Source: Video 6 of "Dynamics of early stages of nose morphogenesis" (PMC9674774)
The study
The author films living chicken embryos by time-lapse microscopy, and measures tissue movements in some films, to ask how the tissue of the early flat embryo (blastodisc) gives rise to the eye and nose regions of the head.

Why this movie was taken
It covers neurulation and the early stage of eye formation. At early stages embryos are removed from the egg, rinsed and filmed in a flat Petri dish. Imaging is in white light with an ordinary microscope and a double slit for contrast; there is no staining or fluorescence, so grey levels are not a molecular marker. Single panel, no treatment described. Listed as dorsal view, 10X, 8 h; no clock is visible in the two frames supplied. Scale bar 1 mm. Labels in the last frame mark the brain vesicles and the eye capsule. Unsure: the field is about 4 mm wide, which seems large for the stated 10X, so the listed view and duration may not apply to this file.

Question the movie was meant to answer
How do the neural tissue and the presumptive eye region change in shape and position during this period, and how are they placed relative to each other?

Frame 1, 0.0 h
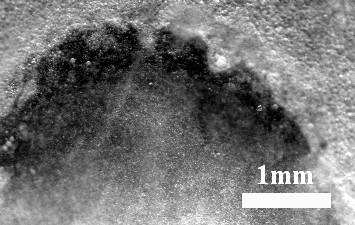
The system is the front of a flat chick blastodisc, a sheet only a few cells thick that is about to build a head. Known chick anatomy gives the plan: the ectoderm thickens along the midline into a neural plate, whose edges rise and fuse into a tube. The eye field begins as one domain in the anterior plate, then separates into two optic vesicles bulging from the forebrain, while the neighbouring non-neural ectoderm supplies lens and nasal placodes. Cell shape change, midline convergence and tissue tension drive this folding. The film asks how brain and eye territories move relative to each other.

At this point the embryo appears to precede visible neural folding. Coarse, granular tissue outside the arched boundary is probably the yolk-rich area opaca, and the dark crescent inside it the thin anterior area pellucida; contrast here reflects thickness, yolk and lighting, not gene expression. A paler wedge tapers forward along the presumed midline, probably thicker axial tissue that includes the future head neural plate. I see no clear paired folds, closed tube, brain vesicles or eye capsule, so any eye-forming cells still lie unmarked within the sheet. The crescent's ragged front, interrupted by paler tissue, could reflect uneven yolky cells or residual yolk.

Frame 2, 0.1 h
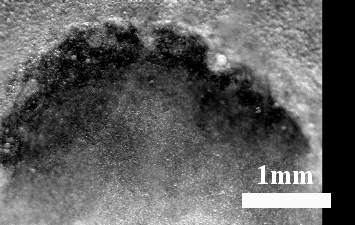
The head-forming sheet is still flat and has not visibly begun to fold, as expected for about six minutes of development. In chick embryos, neural plate narrowing and lifting usually take hours. Bright granules on the pellucida stay within a few tens of micrometres of their earlier places and show no consistent drift toward the midline, so I see no convergence yet. The pale axial tissue looks broader and its edges less distinct, but a focus or lighting change could do that without any cell movement.

The hazy patch that covered part of the anterior border has largely cleared, exposing a more continuous pellucida–opaca edge beneath. Something that disperses so quickly is probably loose yolk or fluid rather than tissue growth, which supports the residual-yolk reading for that stretch. The notch near the midline and the rounded body at the border persist, so these may be attached yolky cells. Neural folds and eye territories remain indistinguishable.

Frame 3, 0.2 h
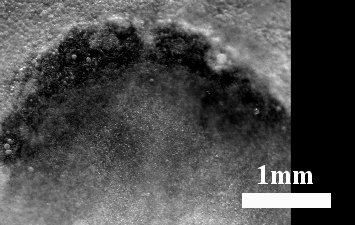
The head-forming sheet is still essentially flat and shows no folding over these few minutes, but parts of it have started to move relative to one another. The yolky granules serve as natural landmarks: those on one flank and near the midline shift slightly forward, which a small turn or settling of the whole blastodisc would explain. On the other flank an inner granule moves about 20 µm toward the midline and slightly backward, repeating its previous step, while a neighbour at the border moves outward. Their gap has grown from about 180 to 250 µm since the start, and a rigid turn would leave it unchanged. Early convergence of the ectoderm, or two granules riding on different layers, would fit. The lost strip of lateral tissue is a cropped field edge, probably from realigning a shifted embryo, not tissue retraction.

The pale midline notch now crosses the dark crescent more continuously, toward the axial tissue. It could be yolky cells or fluid spread across the thin pellucida, but sharper focus there could equally expose a bridge already present. Any molecular patterning of the eye field would be invisible here, so a still sheet does not mean an inactive one.

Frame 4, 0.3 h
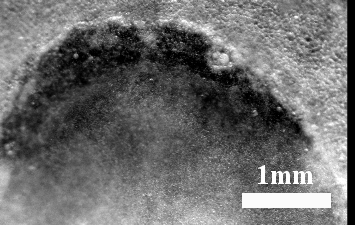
The head-forming sheet has still not folded, but a small midward movement is now a trend on one flank. The inner granule there moves toward the midline for the third step running, about 60 µm since the start, while its neighbour at the border does not follow, so their gap reaches about 275–280 µm from 180 µm. The granule on the opposite flank also sits roughly 20 µm closer to the midline, and the span of about 2 mm between the two flanks shortens by about 1.6% in this step and 3% since the start. Early convergence of the ectoderm would have this direction. Contraction of the whole sheet fits less well, because the border granule moves the other way, but granules lying on different layers cannot be excluded.

The lateral strip is back in view, with the pellucida–opaca border running smoothly backward along that flank, which supports cropping rather than tissue retraction. The pale midline bridge is again interrupted by dark pellucida, weakening my idea that yolky material had spread across it; focus is the likelier cause. The rounded body at the border now resolves into a large globule ringed by smaller ones, probably a yolky cluster lodged there. No neural folds or eye territories are distinguishable.

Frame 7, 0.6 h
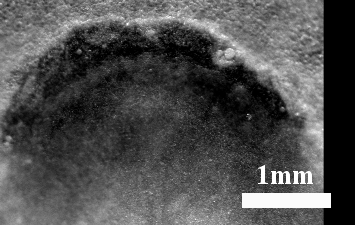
The head-forming tissue now appears to advance along the axis: a granule near its front moves forward roughly 40–60 µm relative to landmarks at the pellucida–opaca border, and the dark pellucida narrows at the midline as the pale domain's arched front edge sharpens. Axial extension of the anterior neural plate and underlying tissue would do this, though better focus may explain part of the sharpening.

On one flank, the inner granule keeps moving steadily toward the midline while its neighbour at the border goes the other way. Their gap, already widening since the start, grows from about 280 to 390 µm, mostly after 0.4 h. Whole-sheet drift or rotation cannot do that. The granule could ride on converging ectoderm, or sit loosely on another layer. The opposite flank largely shifts with the border, so bilateral convergence is unproven.

The yolky cluster's globules rearrange, consistent with loose attachment. The dark line ahead of the pale domain might be an early head fold, but no neural folds or eye territories are distinguishable.

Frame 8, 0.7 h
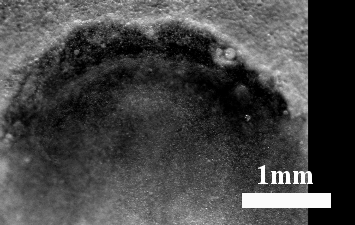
The front of the blastodisc is now stretching sideways more than it is converging. On the flank where the gap had been opening, the border granule moves outward and backward about 55 µm, while the inner granule shifts only about 15 µm toward the midline, so their separation grows from roughly 385 to 430 µm. On the other flank, a pellucida granule moves about 30 µm away from the midline. This weakens my convergence reading: most of this step's widening comes from the border moving outward. In chick embryos, edge cells of the area opaca crawl over the vitelline membrane and keep the disc under tension; similar pulling could explain this, though slackening or settling in the dish could too.

The pale axial domain's arched front rim is clearer, but shows no obvious further advance. A thickened anterior margin or incipient head fold would look like this, as would better focus. Paired neural folds and eye territories remain indistinguishable.

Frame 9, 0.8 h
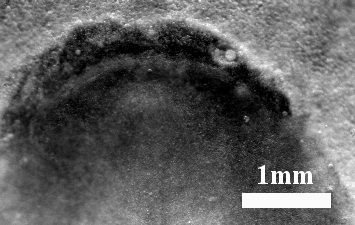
The sideways stretching of the front of the disc has paused. The inner and border granules on one flank stay about 430 µm apart, and both shift only about 15 µm. The granule on the opposite flank moves roughly 20 µm back toward the midline, undoing much of its last outward step. Pulling by the area opaca edge should give a steadier trend, so my tension reading is weaker, and slight settling or relaxation of the sheet fits this back-and-forth at least as well.

The clearest change is at the front of the axial domain, where the rim now resolves as a pale arc with a darker strip behind it, most distinct on one flank. A thickened or slightly raised ectodermal ridge, perhaps an incipient head fold, would give this relief. However, a midline granule just behind the rim also sharpens without moving, so focus contributes, and the rim has not advanced. Paired neural folds and eye territories remain indistinguishable.

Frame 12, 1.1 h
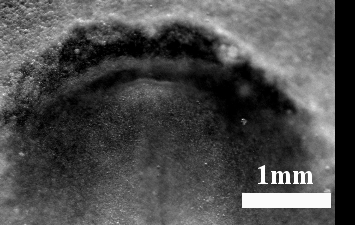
The front of the axial tissue is probably beginning to lift into a head fold. A thin, crisp edge about 0.6 mm wide emerges across the midline, faintly at 0.9 h while the surrounding opaca is still sharp, so refocusing alone is unlikely to explain its first appearance. A later focus change sharpens it and reveals a dark midline line farther back, possibly the neural groove, though notochord or primitive streak could look similar. This inner edge, about 0.2 mm behind the outer pale arc, is a better head-fold candidate than the arc I proposed earlier.

Sideways separation also resumes, so the pause I described was brief. The inner granule moves midward and backward while the border granule moves outward, steadily widening their gap from about 430 to 520 µm. The border granule blurs while the inner one stays sharp, so they probably lie at different heights, perhaps on different layers. Bilateral convergence remains unproven, and eye territories indistinguishable.

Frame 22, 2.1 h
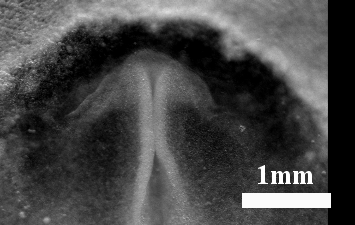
The anterior neural plate is now rolling up into a tube while the head pushes forward. The head fold advances steadily, about 0.3–0.35 mm toward the pellucida border. By 1.4 h it has broadened, and its arch then steepens as its wings sweep back. The midline line I left uncertain is a neural groove: it sharpens behind the rim first, then paired neural folds rise beside it and converge. Bilateral convergence is therefore clear for the folds, whatever the granules were doing.

By 2.1 h the folds meet, or nearly so, along a stretch ending about 1.1 mm behind the front, with gaps ahead and behind. In chick embryos, first contact occurs near the future midbrain; fusion cannot be judged here. Midline hinge bending by apical constriction, convergent extension and pushing by lateral ectoderm probably combine. These steps usually take several hours in chick, so the label timing may be compressed. Eye cells probably lie in the still-open anterior folds; no optic bulges show.

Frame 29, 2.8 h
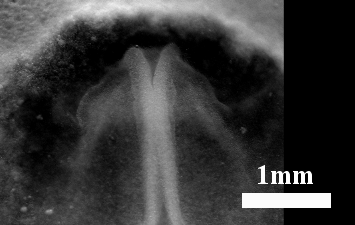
The neural folds are now zippering backward from their first contact, closing the groove over the future brain. The rear meeting point retreats steadily by roughly 0.4–0.5 mm, while the still-open folds behind it close from about 0.5 to 0.3 mm apart. Forward closure is much slower, about 0.1 mm. Ahead of it, the fold tips rise beyond the smooth front rim and flare apart, leaving a V-shaped anterior neuropore. Fold-to-fold adhesion probably ratchets the closure that hinge bending and lateral ectoderm push along; fusion itself is not resolved.

Pale bands sharpen obliquely backward from the head's wings, framing an arch. These are probably the foregut floor's edges with precardiac mesoderm, as the anterior intestinal portal forms in chick at this stage, though lateral body folds could look similar. Head advance has slowed to about 0.05 mm. Faint outlines flanking the closed stretch may be tube walls beneath. Eye cells probably lie in the flared fold tips; no optic bulges show yet.

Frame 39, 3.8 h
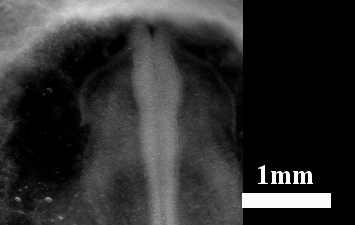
The neural folds are closing at both ends, and the closed tube is swelling at the front into what is probably the first brain vesicle. The rear folds come together by about 3.1–3.3 h, leaving a thin midline seam. The anterior neuropore narrows gradually, then shrinks faster after 3.6 h to a notch. Just behind it the tube bulges on both sides, reaching about 0.55 mm wide against 0.4 mm farther back. This fits forebrain walls beginning to push out optic vesicles, perhaps as cells rearrange and a lumen opens. The bulge lies roughly 0.6 mm behind the fold tips, so eye cells may sit in these walls rather than in the tips, as I had proposed.

The tips advance steadily, by about 0.25 mm, to the opaca border; rear granules also shift forward, so roughly half may be whole-embryo drift. Meanwhile the pale arch retreats about 0.4–0.5 mm and the head's flanks round out, supporting an anterior intestinal portal moving backward as the foregut lengthens.

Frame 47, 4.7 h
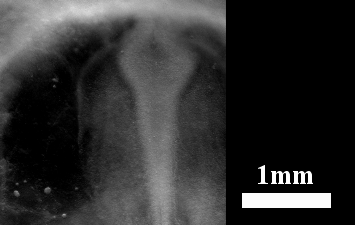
The forebrain is ballooning sideways, probably as its walls push out paired optic vesicles. The bulge widens fairly steadily on both sides, from about 0.55 to 0.87 mm, while the tube behind stays near 0.42 mm. Growth confined to the front argues against general swelling of the neural tube and supports placing eye cells in these walls. Evaginating epithelium and cell rearrangement probably drive it, with lumen pressure possibly helping; the film cannot separate them.

The anterior neuropore's outer notch disappears by about 4.2 h, so the folds meet or nearly meet there. A dark midline patch then spreads between the bulges, probably an opening lumen beneath a thin roof, though a remaining neuropore slit or focus could contribute.

The bulge's widest level moves forward about 0.27 mm, against roughly 0.1 mm for yolky granules, so the eye region genuinely shifts toward the head's front. The head's flank edges lengthen backward, and the pale-framed arch behind retreats almost out of view, consistent with continued foregut lengthening.

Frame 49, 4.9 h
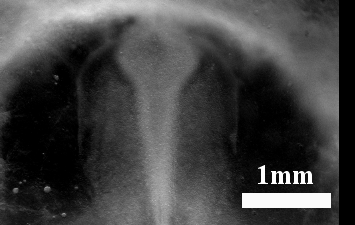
The forebrain keeps pushing its side walls outward, more slowly or simply over too short an interval to show much: the bulge widens from about 0.88 to 0.91 mm while the tube just behind stays near 0.4 mm. Its outline changes from a diamond to a rounder bulb as the shoulders fill out, as expected if the optic vesicle walls continue to evaginate. The widest level moves forward about 0.04 mm, but a nearby granule moves about 0.03 mm, so most of this is probably shared drift.

The pointed front of the dark midline patch softens into a rounder shape. Final closure of the anterior neuropore over the lumen would do this, but so would a focus change.

The previously cropped flank is back in view, and its head edge mirrors the other: both lie roughly 0.9 mm from the midline and fade at a similar level. That symmetry supports paired lateral limits of the head fold rather than one-sided tension. No separate eye capsule is distinguishable.

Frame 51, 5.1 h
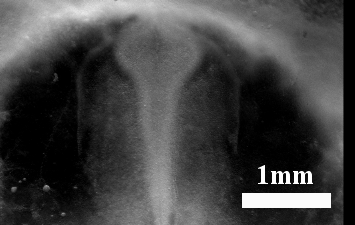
The forebrain's side walls continue to push outward. The bulge widens from about 0.91 to 0.95 mm, mostly after 5.0 h, while the tube just behind stays near 0.4 mm or narrows slightly. This keeps the growth local to the presumptive optic walls and sharpens the neck behind them. Known optic vesicle evagination combines epithelial bending with cell rearrangement, which would fit, but individual cells are not resolved. The widest level also moves forward about 0.05 mm, against 0.01–0.02 mm for the lateral granules, so more of this step is probably local to the forebrain than in the last one.

Behind the neck, a narrow granular fringe starts to stand off from both sides of the tube from about 5.0 h, roughly 0.1 mm wide. It could be the first neural crest cells leaving the dorsal tube, but it is too slight to be sure.

The dark midline patch again tapers forward, into a fine dark line at the front. That weakens my suggestion that its rounding marked final anterior neuropore closure: a closing slit or fresh seam may remain, with focus affecting how it looks. The head's flank edges barely move. No separate eye capsule is distinguishable.

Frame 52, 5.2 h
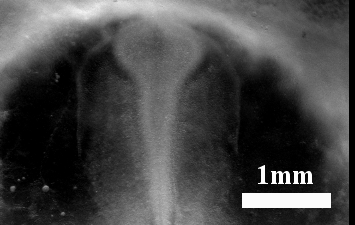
The forebrain continues to balloon sideways: the bulge widens from about 0.95 to 0.99 mm, similar to the previous step, while the tube behind stays near 0.4 mm. Both shoulders move outward by roughly 10–20 µm, and the head's flank edges hardly move. The presumptive optic walls are therefore still advancing into the space between brain and surface ectoderm, as expected of evaginating vesicles approaching the ectoderm that can later form lens. Contact is not visible. The step is small, but it continues a sustained trend.

The granular fringe beside the tube persists and its outer edge moves a further 30 µm or so outward on each side. That continued, symmetrical movement makes emigrating neural crest more likely than a focus effect, though single cells are not resolved.

The bulge's front half also becomes fuller and rounder, while the yolky granules move no more than about 20 µm, without a shared forward drift. The dark midline patch loses its fine forward line and looks broad and diffuse again, which probably reflects focus or lumen depth, so it cannot date neuropore closure. No separate eye capsule is distinguishable.

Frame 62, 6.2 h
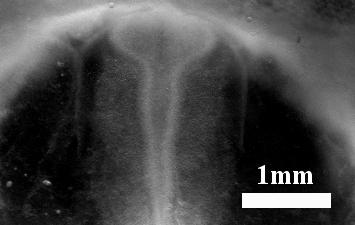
A granular sheet of cells spreads outward from both sides of the brain tube, probably cranial neural crest leaving the dorsal midline, while the forebrain pushes out its paired swellings. The sheet's outer edges advance steadily and symmetrically, from about 0.1 mm to 0.4–0.5 mm beyond the tube walls, starting right behind the forebrain neck. In chick, cranial crest delaminates and moves laterally between HH9 and HH10 (PMC7591248). About 0.35 mm/h is several times the 75 µm/h reported for cultured chick crest cells (PMC9270958), so tissue spreading may add to migration, or the time and length scales may be off. Single cells are not resolved, so expanding head mesenchyme remains possible.

The bulge widens from about 1.0 to 1.25 mm while the tube behind stays near 0.4 mm. It shortens front to back by roughly 0.1 mm, changing from a bulb into a transverse, mushroom-like form, increasingly recognisable as early optic vesicles. Redirection of wall cells sideways would do this, but so could the front bending down or pressing against the opaca.

Behind the neck, two pale walls gradually resolve around a darker, tapering core without widening of the tube, probably the brain lumen opening or its roof thinning. A fine midline line returns in the forebrain; closure remains undatable. No separate eye capsule or constricted stalk shows.

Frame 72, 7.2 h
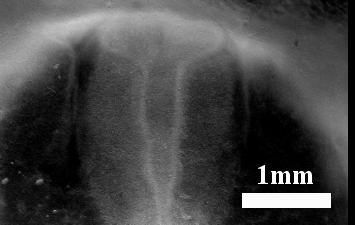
The brain tube behind the forebrain is now inflating too, while the presumptive optic walls keep pushing sideways. The forebrain widens steadily from about 1.2 to 1.44 mm as its front flattens. Behind the neck, the two pale walls move apart from roughly 0.3 to 0.4 mm, and the point where they converge retreats by about 0.4 mm. Because the outer tube widens as well, focus alone cannot explain the darker core: the lumen is probably opening backward. The walls do not taper evenly: by about 6.9 h they stay about 0.4 mm apart over a front stretch, then step in to about 0.29 mm and run nearly parallel before converging. That step is probably the first sign of a boundary between two brain vesicles. Known drivers include fluid pressure in a sealed lumen and wall growth, but this film measures neither.

The granular sheet flanking the tube, probably neural crest, keeps spreading but slows, gaining only about 0.1 mm on each side, and nearly stops by about 7.0 h just inside the head's flank edges. Opaca granules shift backward about 40 µm, so pressing or bending may contribute to the forebrain's flattening. The optic outlines blur, and no eye capsule or stalk is distinct.

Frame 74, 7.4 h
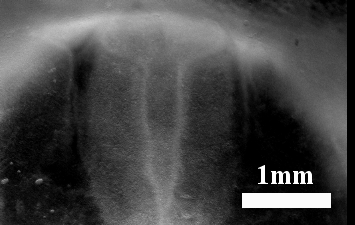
The presumptive optic walls are still moving outward, but the brain tube behind them makes no measurable progress in this short step. The forebrain widens by only about 40 µm, from roughly 1.44 to 1.48 mm; its blurred margin makes this tentative, though it follows the earlier trend. The pale tube walls stay about 0.43 mm apart and the point where they converge barely moves, so the backward lumen opening I described has paused or is too slow to resolve.

The clearest motion is in the tissue beside the head. On one flank, pellucida granules near the opaca border shift steadily outward and backward by about 55–60 µm, and the head's edge line moves outward about 30 µm, while granules farther back move 0–30 µm. This local gradient argues against whole-embryo drift. The widening head may be displacing the surrounding sheet, but local folding or tension from the opaca would look similar, and the opposite flank barely moves. No separate eye capsule or stalk is distinguishable.

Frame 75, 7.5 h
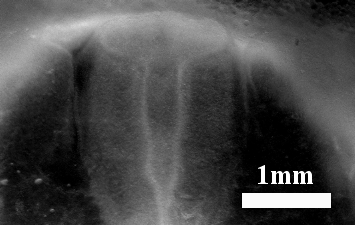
The forebrain's paired optic swellings hold their shape over this short step. They still span about 1.48 mm, and a crisper outer margin, mainly a focus gain, makes the earlier tentative width more secure without showing new growth. Each side now reads as a rounded lobe whose rear edge slopes into the neck, as expected of early optic vesicles with a broad, unconstricted base. The tube walls behind stay about 0.4 mm apart and their meeting point does not move, so lumen opening remains unresolvable here.

Beside the head, the sheet keeps deforming locally: on one flank two pellucida granules near the front move another 15–25 µm outward and slightly backward, while those farther back stay within about 10 µm. Because the lobes did not widen measurably, their direct pushing explains this less well; a deepening ectodermal fold or tension from the opaca is at least as likely. On the other flank, a forked line beside the lobe may be a similar fold, brought out by focus. No separate eye capsule shows.

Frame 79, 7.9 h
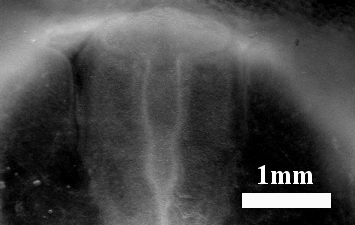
The brain tube behind the forebrain is dividing more clearly into vesicles. The step in its pale walls now deepens into a waist: the walls bow around a barrel about 0.4 mm wide, draw in from about 0.39 to 0.34 mm at its front and from 0.30 to 0.25 mm at its rear, and widen again to about 0.28 mm behind. The change is gradual while the final meeting point barely shifts, so it is in shape rather than length. In chick, local wall constriction with lumen pressure makes such boundaries; this one may be the midbrain–hindbrain boundary.

The forebrain's front midline advances about 45 µm and turns from flat to gently peaked, while granules on one flank move backward 20–50 µm, so the advance is local. The optic lobes' rear outlines blur, so I cannot measure their growth. On that flank the front granule moves about 80 µm outward and backward, and the neighbouring fold edge rounds as its dark cleft narrows, consistent with continued folding of the ectoderm. No separate eye capsule shows.

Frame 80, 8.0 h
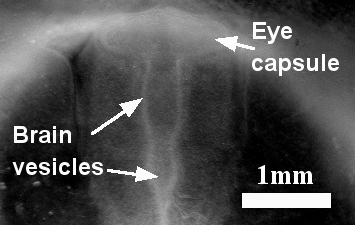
The brain and eye rudiments hold their shape over this last short step. The tube's barrel, waist and second swelling keep their outlines, the forebrain's midline peak does not advance, and lateral pellucida granules move only about 10 µm. The waist therefore persists rather than flickering away, which supports a real constriction between vesicles. One optic lobe's rear curve looks clearer, probably from focus.

The author's labels place the brain vesicles on either side of that waist, and the eye capsule in the lateral forebrain lobe. My repeated statement that no eye capsule showed was thus too strict: the author's capsule is the swelling I called an optic vesicle, still broadly joined to the brain. Across the film, the folds closed first, then the front of the tube ballooned sideways and forward into eye territory, ahead of and lateral to the later-forming vesicles. The labels do not identify which vesicles these are, so a midbrain–hindbrain boundary remains a guess, and lens and nasal placodes are not distinguishable.

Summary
A chick head forms here as an epithelial sheet folds into a tube, whose front then swells into eye and brain territories. Until about 0.8 h the blastodisc stayed flat, but not still: on one flank an inner granule drifted steadily toward the midline while a border granule moved outward. From about 1.1 h a head fold lifted and advanced. Paired neural folds rose and met, or nearly met, by 2.1 h, then zippered mainly backward, leaving a midline seam by about 3.3 h. The front widened on both sides from about 0.55 mm (3.8 h) to 1.48 mm (7.4 h), while the tube behind stayed near 0.4 mm until about 6.2 h. From about 5.0 h a granular sheet, probably cranial neural crest, left both sides of the tube and spread about 0.4–0.5 mm by 7.0 h. A dark core opened backward, and a step in its walls (6.9 h) deepened into a waist between two brain swellings by 7.9 h. Hinge bending, convergent extension, cell rearrangement and lumen pressure are known drivers, but this film measures no forces and resolves no individual cells. Absolute sizes and rates are uncertain: another of the author's films shows the same embryo mirrored, with a scale bar that would make everything about 25% smaller, and 8 h seems short for these stages. Ratios and order are unaffected.

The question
The movie answers this partly. Shape and position are clear at tissue scale: the folds converge at the midline (2.1–3.8 h), then the anterior tube widens sideways and shifts forward (3.8–6.2 h). By 8.0 h the author's eye capsule is a lateral forebrain lobe, broadly joined to the brain, ahead of and lateral to the labelled vesicles. The eye region therefore appears as part of the neural tube, not as a separate structure approaching it. The origin of eye cells is not shown: nothing marks them at 0.0–0.7 h, and assigning the 3.8 h bulge to eye rests on continuity with the labelled lobe. Depth and lens contact are also invisible.

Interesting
1. The forebrain starts to widen at 3.6–3.8 h while the neuropore notch is open, and widens fastest at about 4.0–4.7 h (about 0.4 mm/h, against about 0.25 mm/h afterwards), as the outer notch disappears. Optic outgrowth may begin without a sealed lumen and speed up with closure. Moderately sure, because an outer notch does not prove the lumen is open. Sections or dye injection would check sealing; venting the lumen would test pressure.

2. At 3.8 h narrow fold tips extend about 0.6 mm ahead of the bulge, yet by 6.2 h the broad bulge occupies the front. Tip tissue may be absorbed, bent beneath the head or overtaken. The change is clear; its cause is not. In chick, cells at this anterior border contribute to olfactory placodes, so dye-labelling the tips could bear on nose origin.

3. The granular sheet starts right behind the optic neck and spreads symmetrically at about 0.35 mm/h (5.2–6.2 h), then nearly stops near the head's flank edges. The author's description says crest migration begins by the end of the film, which supports the identity, but cultured chick crest cells move at about 75 µm/h (PMC9270958). The movement is certain, the identity probable; a crest marker and single-cell tracking would separate migration from tissue spreading or compressed time.

